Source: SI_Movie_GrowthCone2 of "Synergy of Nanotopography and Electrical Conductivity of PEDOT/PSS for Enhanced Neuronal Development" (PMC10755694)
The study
The authors coat a grooved polycarbonate compact disk (pitch 1.5 µm) with gold and then a thin layer of the conductive polymer PEDOT/PSS, giving a substrate called NanoPEDOT. They culture mouse Neuro2a (N2A) neuroblastoma cells on it, induce neuronal differentiation with low serum and retinoic acid, and test what surface topography and electrical stimulation do to neurites.

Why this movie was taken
To watch growth cones, the structures at the distal part of growing neurites, on NanoPEDOT over time. It is a single greyscale-looking view of cells with no fluorescent marker described; the imaging method is not stated. No electrical stimulation is mentioned for this movie. The text gives a time scale of about 4 h for the growth cone movies; frame interval, day of differentiation and scale are not given, and no clock or scale bar is visible in the frames supplied. Groove direction is not labelled.

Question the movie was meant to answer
How do growth cones behave over time on the grooved substrate, and how does their movement relate to the groove direction?

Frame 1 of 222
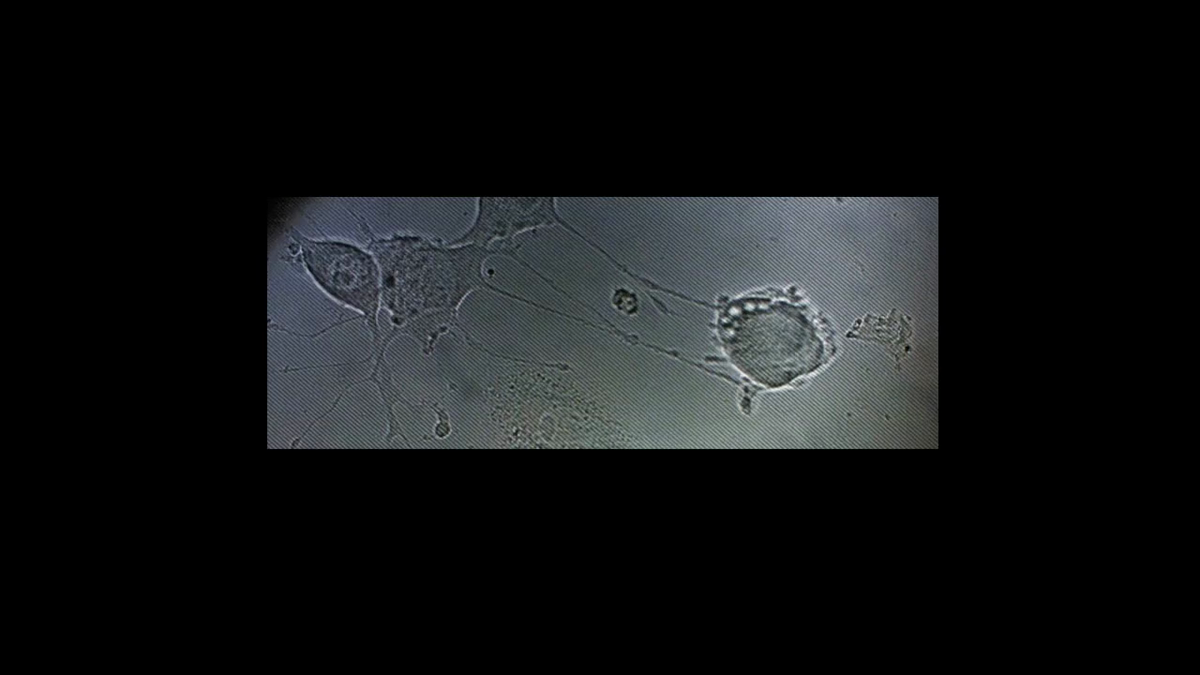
Neuro2a cells pushed toward a neuronal state by low serum and retinoic acid are extending neurites here, each steered at its tip by a growth cone. In growth cones generally, actin polymerises at the leading edge and flows rearward under myosin pull; adhesions that grip the substrate turn that flow into advance, and microtubules then consolidate the shaft behind. Grooves can bias this by favouring adhesions and filopodia that lie along the ridges, and the movie asks whether that bias shows in growth cone movement.

The fine parallel diagonal lines are probably the 1.5 µm grooves. The culture is already differentiated: a cluster of flattened, touching cell bodies sends several long, thin neurites toward a large, thick cell. The two upper shafts start within about 7° of the lines, but the shared lower shaft lies nearly 20° off. Some carry small swellings, perhaps cargo or varicosities. One shorter neurite ends freely in a small knob, about 30° off the lines, and a side branch of the upper long neurite ends with a fine thread at its tip; both are likely growth cones. On the cluster's other side, thin branched neurites cross the lines, so groove guidance is not absolute.

The thick cell has rounded up, with refractile vacuole-like bodies and a knobbly, bleb-like margin. It may be stressed or only weakly spread; one frame cannot tell, nor show whether the arriving neurites contact it or originate from it.

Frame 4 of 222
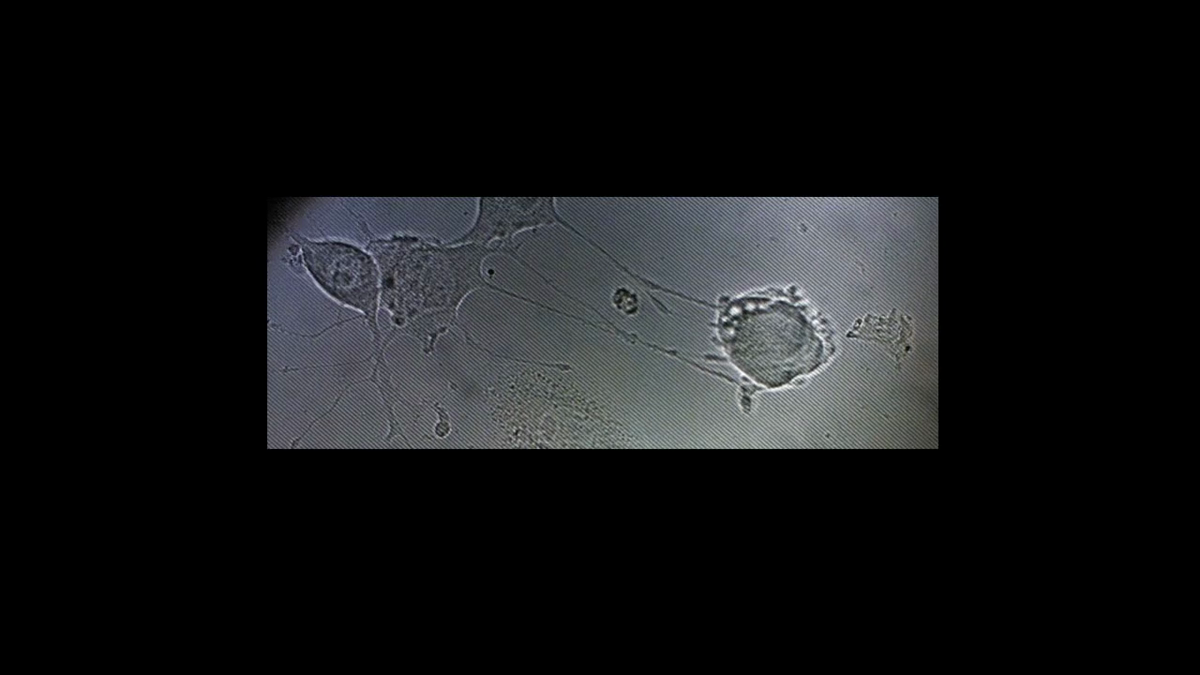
The neurites and cells hold their positions over this short interval. The free-ending neurite keeps its knobbed tip in the same place, the side branch keeps a fine thread at its tip, and the shafts running to the thick cell neither lengthen nor retract visibly. Each picture is held for three frames, so only two moments are compared, about three minutes apart if the movie covers the roughly 4 h given in the text. Growth cones commonly advance by tens of micrometres per hour and often pause, so a still tip here fits either a pause or movement too small to resolve, and says nothing yet about groove guidance.

The thick rounded cell is just as quiet: the refractile bodies along its neurite-facing rim keep their number and arrangement, and its outline and attachments stay put. In other cells a bleb swells and retracts within a couple of minutes (PMC4632591), so a margin that looks the same at both moments argues against vigorous blebbing. The flat, ragged patch beyond it keeps its shape, so it could be a poorly motile cell fragment or residue rather than an advancing growth cone.

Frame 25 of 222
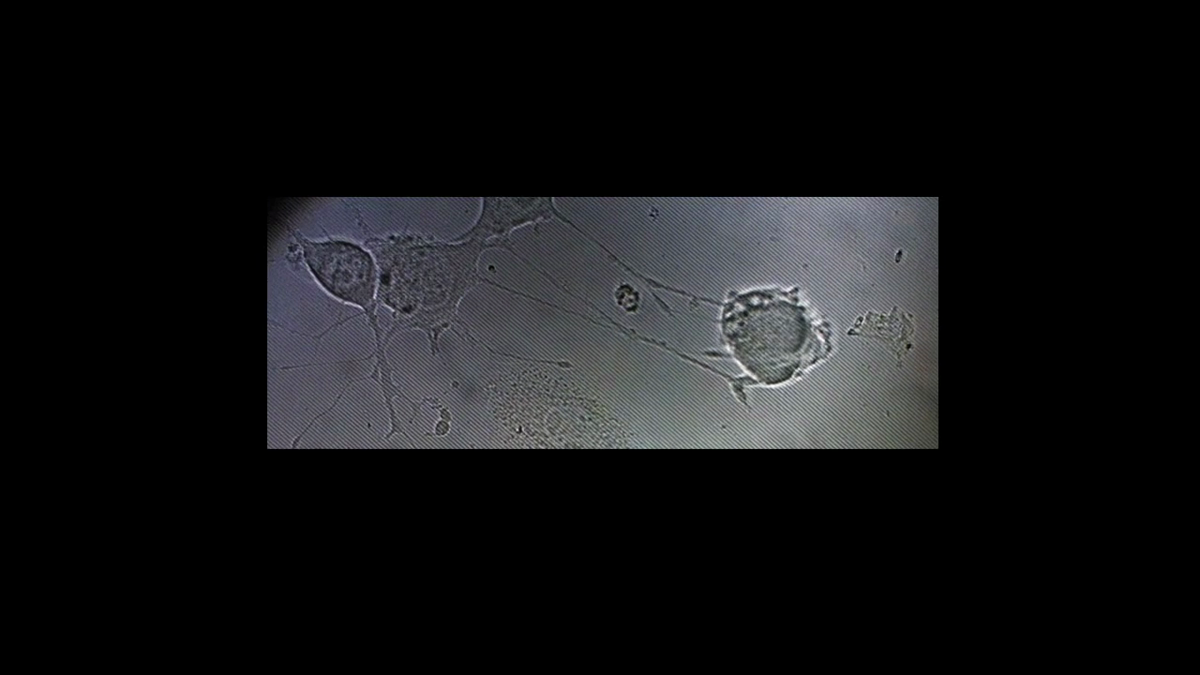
The thick rounded cell is remodelling its edge, and the contacts beside it shift with it. Its lower appendage changes steadily from a knobbed stub to a tapered, pointed foot, the blebbed far margin draws in and reshapes, and the separate refractile bodies along the upper rim begin to dim and rearrange. Slow change in one place suggests cortical actomyosin remodelling around persistent adhesions. The lower long shaft is not fixed: its far end slides with the foot and the shaft swings by about 2° toward the groove direction, probably because the anchorage at the foot is moving.

In the cluster, the middle cell's lower lobe withdraws between anchored points and leaves two thin splayed spikes, as expected when a contractile cortex pulls between adhesions. A dark round body inside this cell moves inward from the lower margin.

The side branch of the upper long neurite is exploring: the fine thread at its tip is replaced by a short hook and then a small fork, as filopodia would do. The knob of the free-ending neurite stays in place to within about one groove spacing for about 23 minutes, if the movie spans 4 h. That looks like a pause, so groove-guided advance remains untested.

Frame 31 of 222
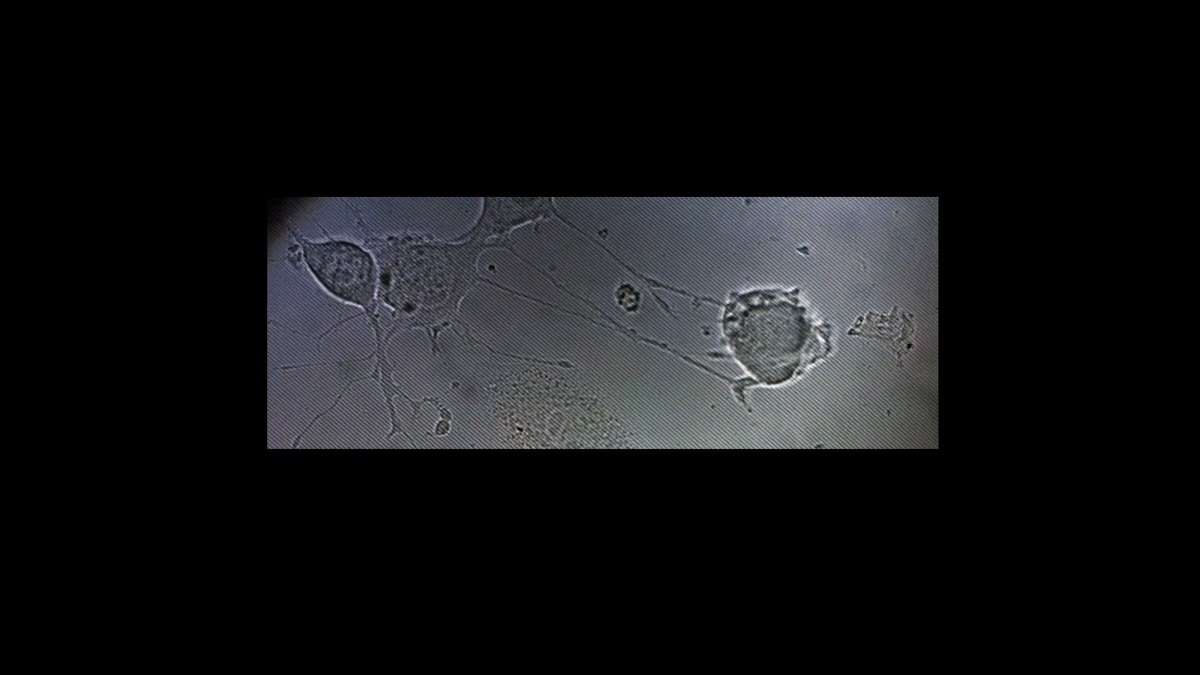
The thick rounded cell keeps remodelling its edge while the neurite tips stay nearly in place. Its lower foot thins into a narrower, hooked point, as expected when the cortex contracts around a small persistent adhesion, leaving a retraction-fibre-like tip. On its neurite-facing side, a small stub just above the thick spike rounds into a bud on the margin, while the spike itself keeps its length. A small dark body also appears just off the margin. That could be a protrusion lying out of focus, a shed bleb, or a drifting particle.

In the cluster, a dark spot becomes distinct at the base of the thick neurite below the spindle-shaped cell, but only at the end of the interval. It may be a stalled organelle, a small local swelling or something newly in focus; nothing here shows transport along the shaft.

The side branch of the upper long neurite keeps a small fork at its tip. The free-ending neurite's knobbed tip still neither advances nor retracts, so its pause continues, and groove guidance remains untested.

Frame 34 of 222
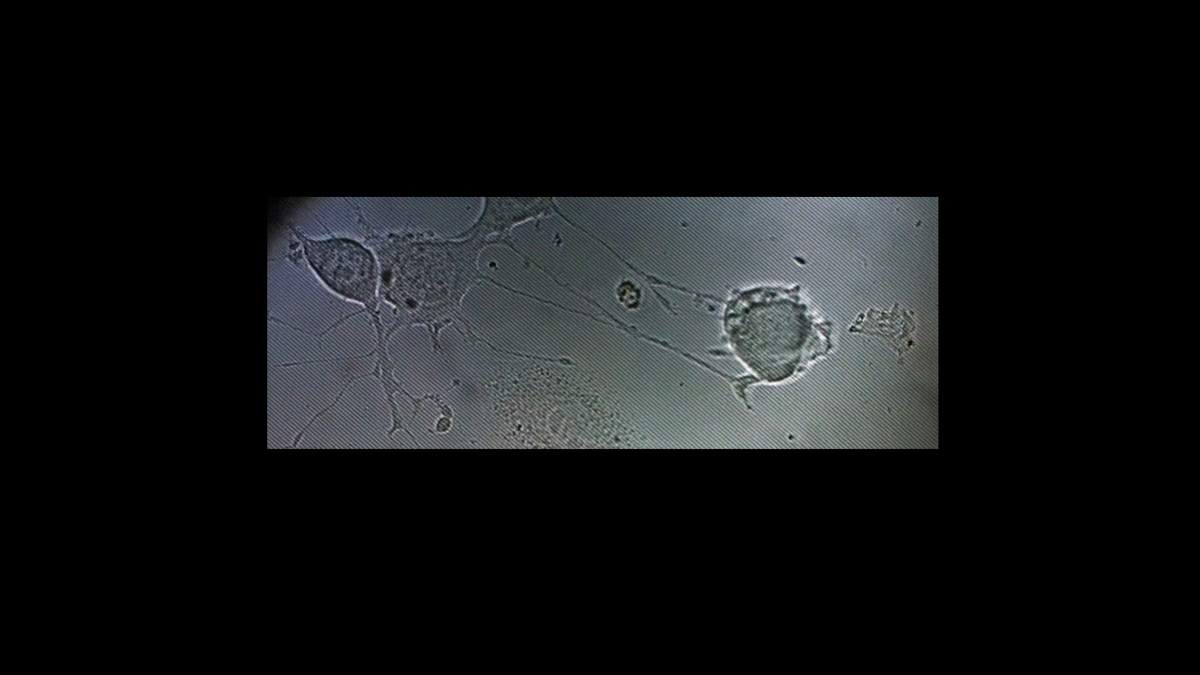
The cells and neurites hold their shape through this interval, which suggests that adhesions and shaft tension are roughly in balance. The free-ending neurite keeps its knobbed tip in place, so its pause continues. The long shafts stay straight along the same paths to the thick cell, and that cell keeps its hooked lower foot and the remaining short spike on its neurite-facing side.

The only abrupt change is in loose material. Between the last two frames, several small particles jump in different directions, and the dark body beside the thick cell shifts toward the upper neurite. This corrects my earlier uncertainty: that body is most likely a drifting particle, not a protrusion, though a shed bleb remains possible. The dark spots in the middle cluster cell look crisper, but contrast changes across the whole field, so this is not evidence of organelle movement.

With no tip advancing, groove guidance remains untested.

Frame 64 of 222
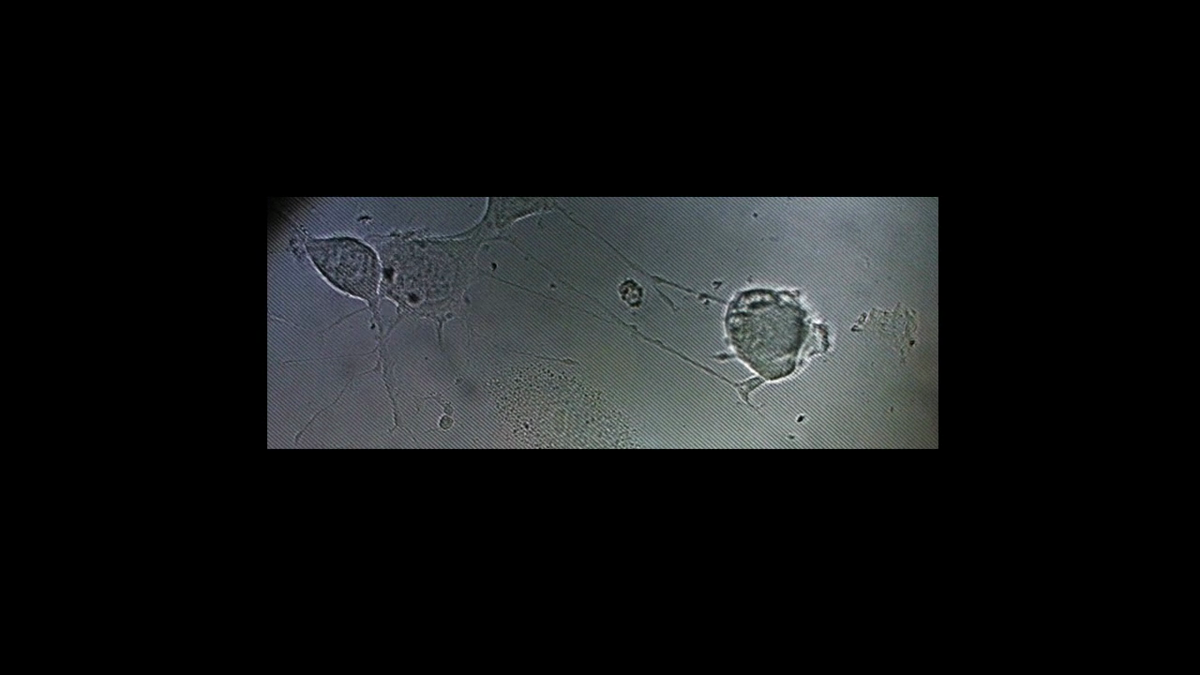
The thick cell's lower foot becomes the most exploratory structure in the field. Its web opens into a small triangle, and from about a fifth of the way in, fine processes sweep around its tip: first on the far side, then on both sides at once, spanning about eight groove spacings (roughly 12 µm if the lines are the 1.5 µm grooves), then shorter again. Processes that extend across the grooves, swing and shorten within minutes behave like growth cone filopodia rather than passive retraction fibres. The lower long shaft, which ends here, keeps swinging slowly and now lies about 13° from the lines.

The cell itself keeps reorganising. The separate refractile bodies along its upper rim give way to fewer, longer pale compartments bordered by a dark band, through vacuole fusion, swelling or folding of the surface. The far-side flap gathers into a more compact, thicker fold, probably by cortical contraction.

The dark drifting body is caught on the upper long neurite beside other debris and stays there, so it is not cargo. The free-ending neurite's knob holds its place to within about one groove spacing. Neurites and flat cells fade together at the end, which points to focus drift rather than retraction.

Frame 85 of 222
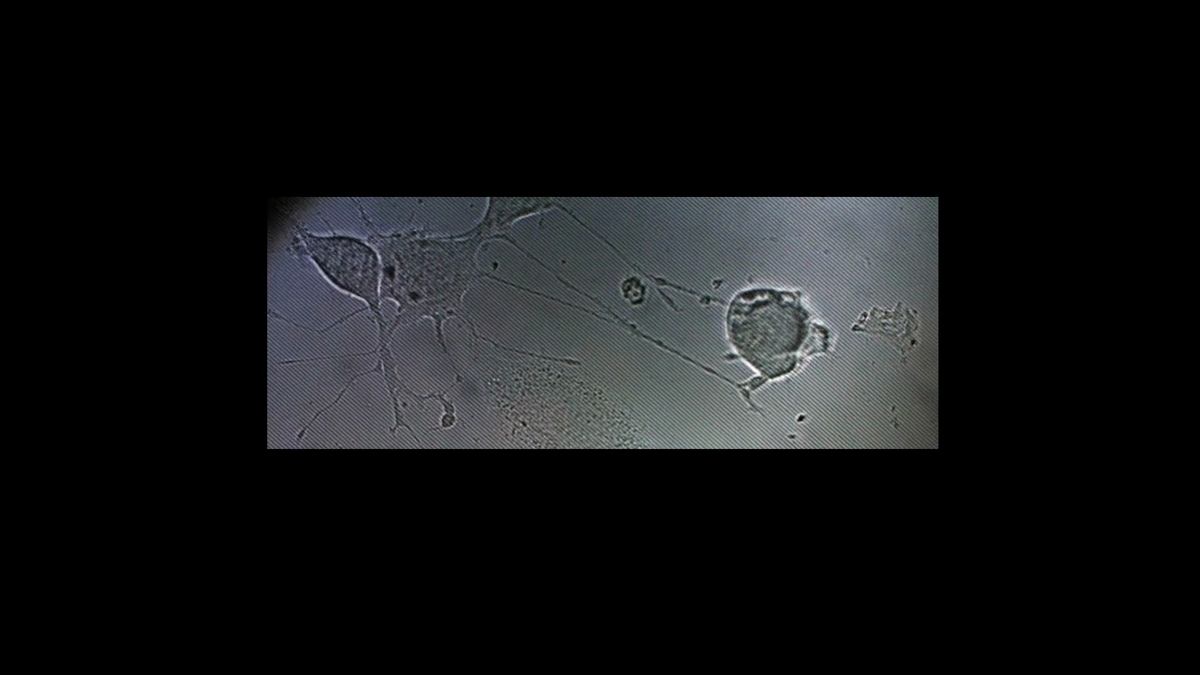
The thick cell withdraws one of its neurite-facing contacts while tightening another. The spike that pointed toward the neurites loses roughly half its length, its outer end drawing steadily back toward the body, as expected when an adhesion lets go and cortical tension reels the process in. At the lower foot the web narrows into a slimmer, forked attachment, while fine filopodium-like processes at its tip keep changing direction. The body outline and far-side fold change little. The pale compartments along the upper rim persist but soften at the end, when the flat cells sharpen, so that softening is probably focus rather than vacuole loss.

The lower long shaft loses its remaining waviness and becomes straight between the cluster's converging neurites and the foot, which suggests that it is now under more even tension. The convergence was already present, consistent with bundling or branching.

The cluster's neurites reappear near their former paths, so their earlier fading was not retraction. The free-ending neurite's rounded knob has slimmed into a narrow taper whose end lies about one groove spacing farther out. That is a reshaped growth cone with at most a very small advance, and it still points well off the grooves.

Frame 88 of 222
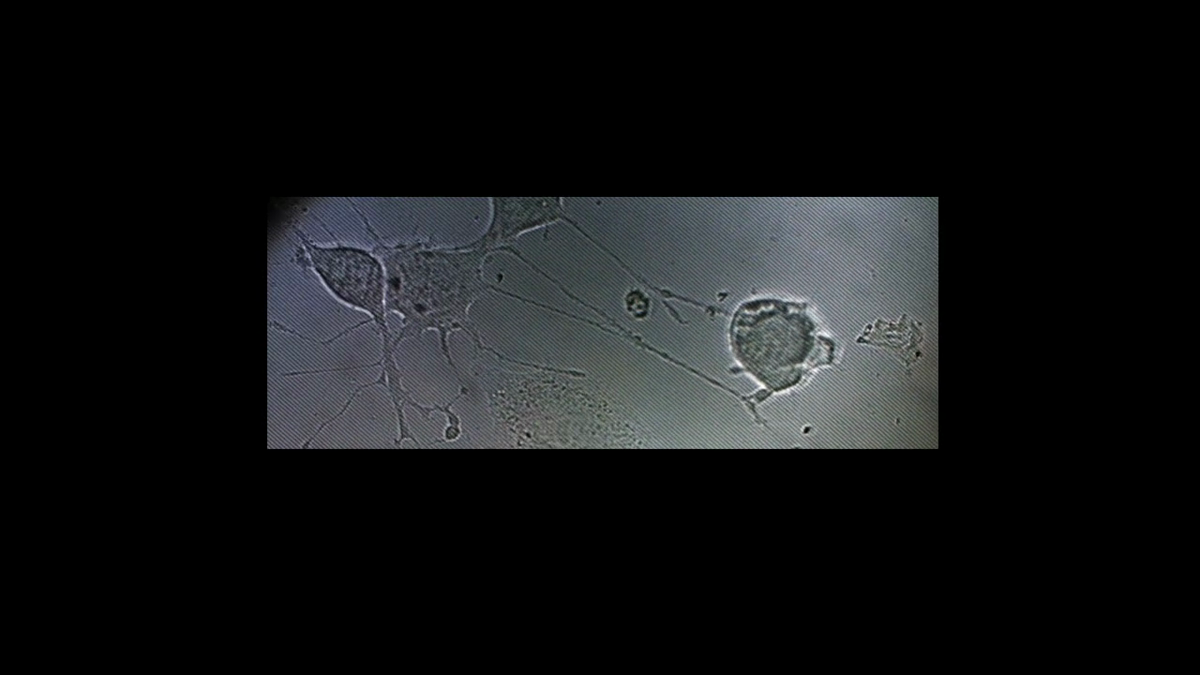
The cells and long shafts stay anchored over this short interval, and only the finest processes change. At the side branch of the upper long neurite, a hook at the tip becomes longer, and it was already lengthening in the moments before, so a filopodium is probably extending across the grooves. The fine processes at the thick cell's foot also change arrangement. Sharper focus at the second moment may exaggerate both.

Cell bodies, neurites and settled particles all shift together by about the same amount, so the field of view moved rather than the cells. Relative to its neighbours, the free-ending neurite's tip is where it was. The thick cell keeps its far-side fold and pale rim compartments.

The shift brings more of the uppermost cluster cell into view. The upper long neurite meets a drawn-out corner of this cell and runs toward the thick cell. That shape is what a neurite emerging from the cell body would give, making the cluster its likely origin, although its growth was not seen.

With no neurite advancing, groove guidance of growth remains untested.

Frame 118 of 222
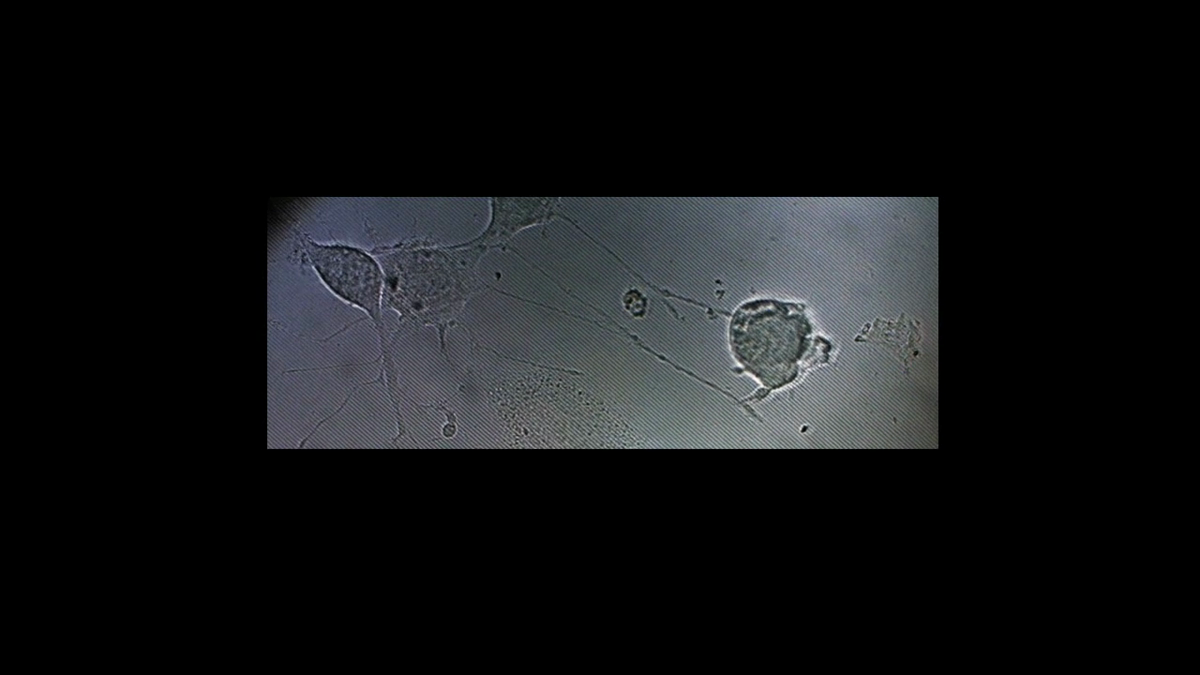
The side branch of the upper long neurite probes and withdraws. Its tip sends out a fine filopodium across the grooves, which gains a small bulb and by about two thirds of the interval reaches at least five groove spacings (about 7 µm if the lines are the 1.5 µm grooves). Within about ten minutes, if the movie spans 4 h, it has shortened to a beaded stub. At the thick cell's foot the opposite happens: the sweeping processes disappear, the fork closes, and the tip settles as a slim spindle lying almost exactly along the grooves. On nanoscale lines in other work, filopodia that do not align scan and retract within five to ten minutes, while aligned ones are stabilised (PMC3012734). These two tips fit that pattern, although two tips prove little.

The thick cell's neurite-facing spike finishes withdrawing into a round bud on the margin. Its far-side flap narrows and crumples into a curled remnant, probably as the cortex draws in poorly adherent membrane.

The lower long shaft stays straight and swings slightly further toward the grooves, and the free-ending neurite's slim tip holds. Flat cells and thin neurites fade but keep their paths, so focus rather than retraction explains it.

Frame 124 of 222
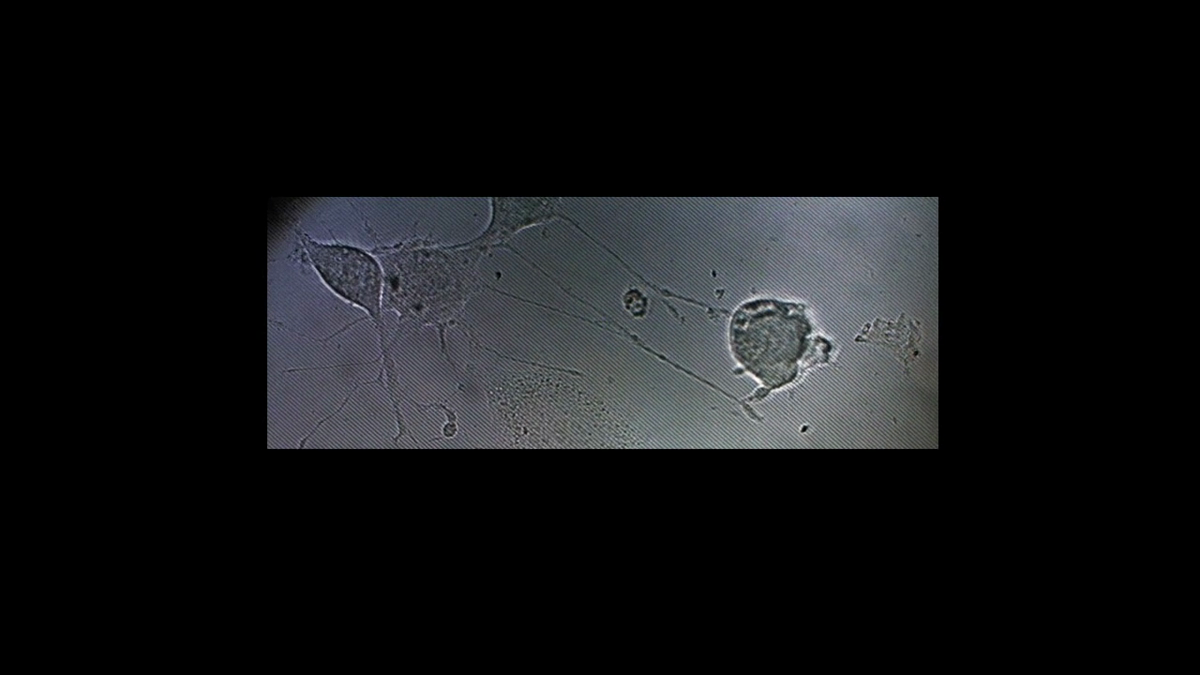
The thick rounded cell has settled after its earlier collapse, and the neurites remain anchored. Its curled far-side remnant keeps its size and attachment, and the pale compartments along its upper rim persist. Contraction of that poorly attached membrane has therefore paused or slowed below what about six minutes can show, if the movie spans 4 h. At the lower foot, the small process beyond the attachment may end slightly more curved, but the change is close to the focus variation, so I would not call it renewed exploration.

The only clear displacement is a dark speck above this cell, which separates from its neighbour early on and then stays nearly still. Its independent movement suggests loose debris rather than part of a neurite.

The flat cells' thin branches become easier to follow along their old paths, again supporting focus drift rather than retraction and regrowth. The free-ending neurite's tip remains paused, so groove-guided advance is still untested.

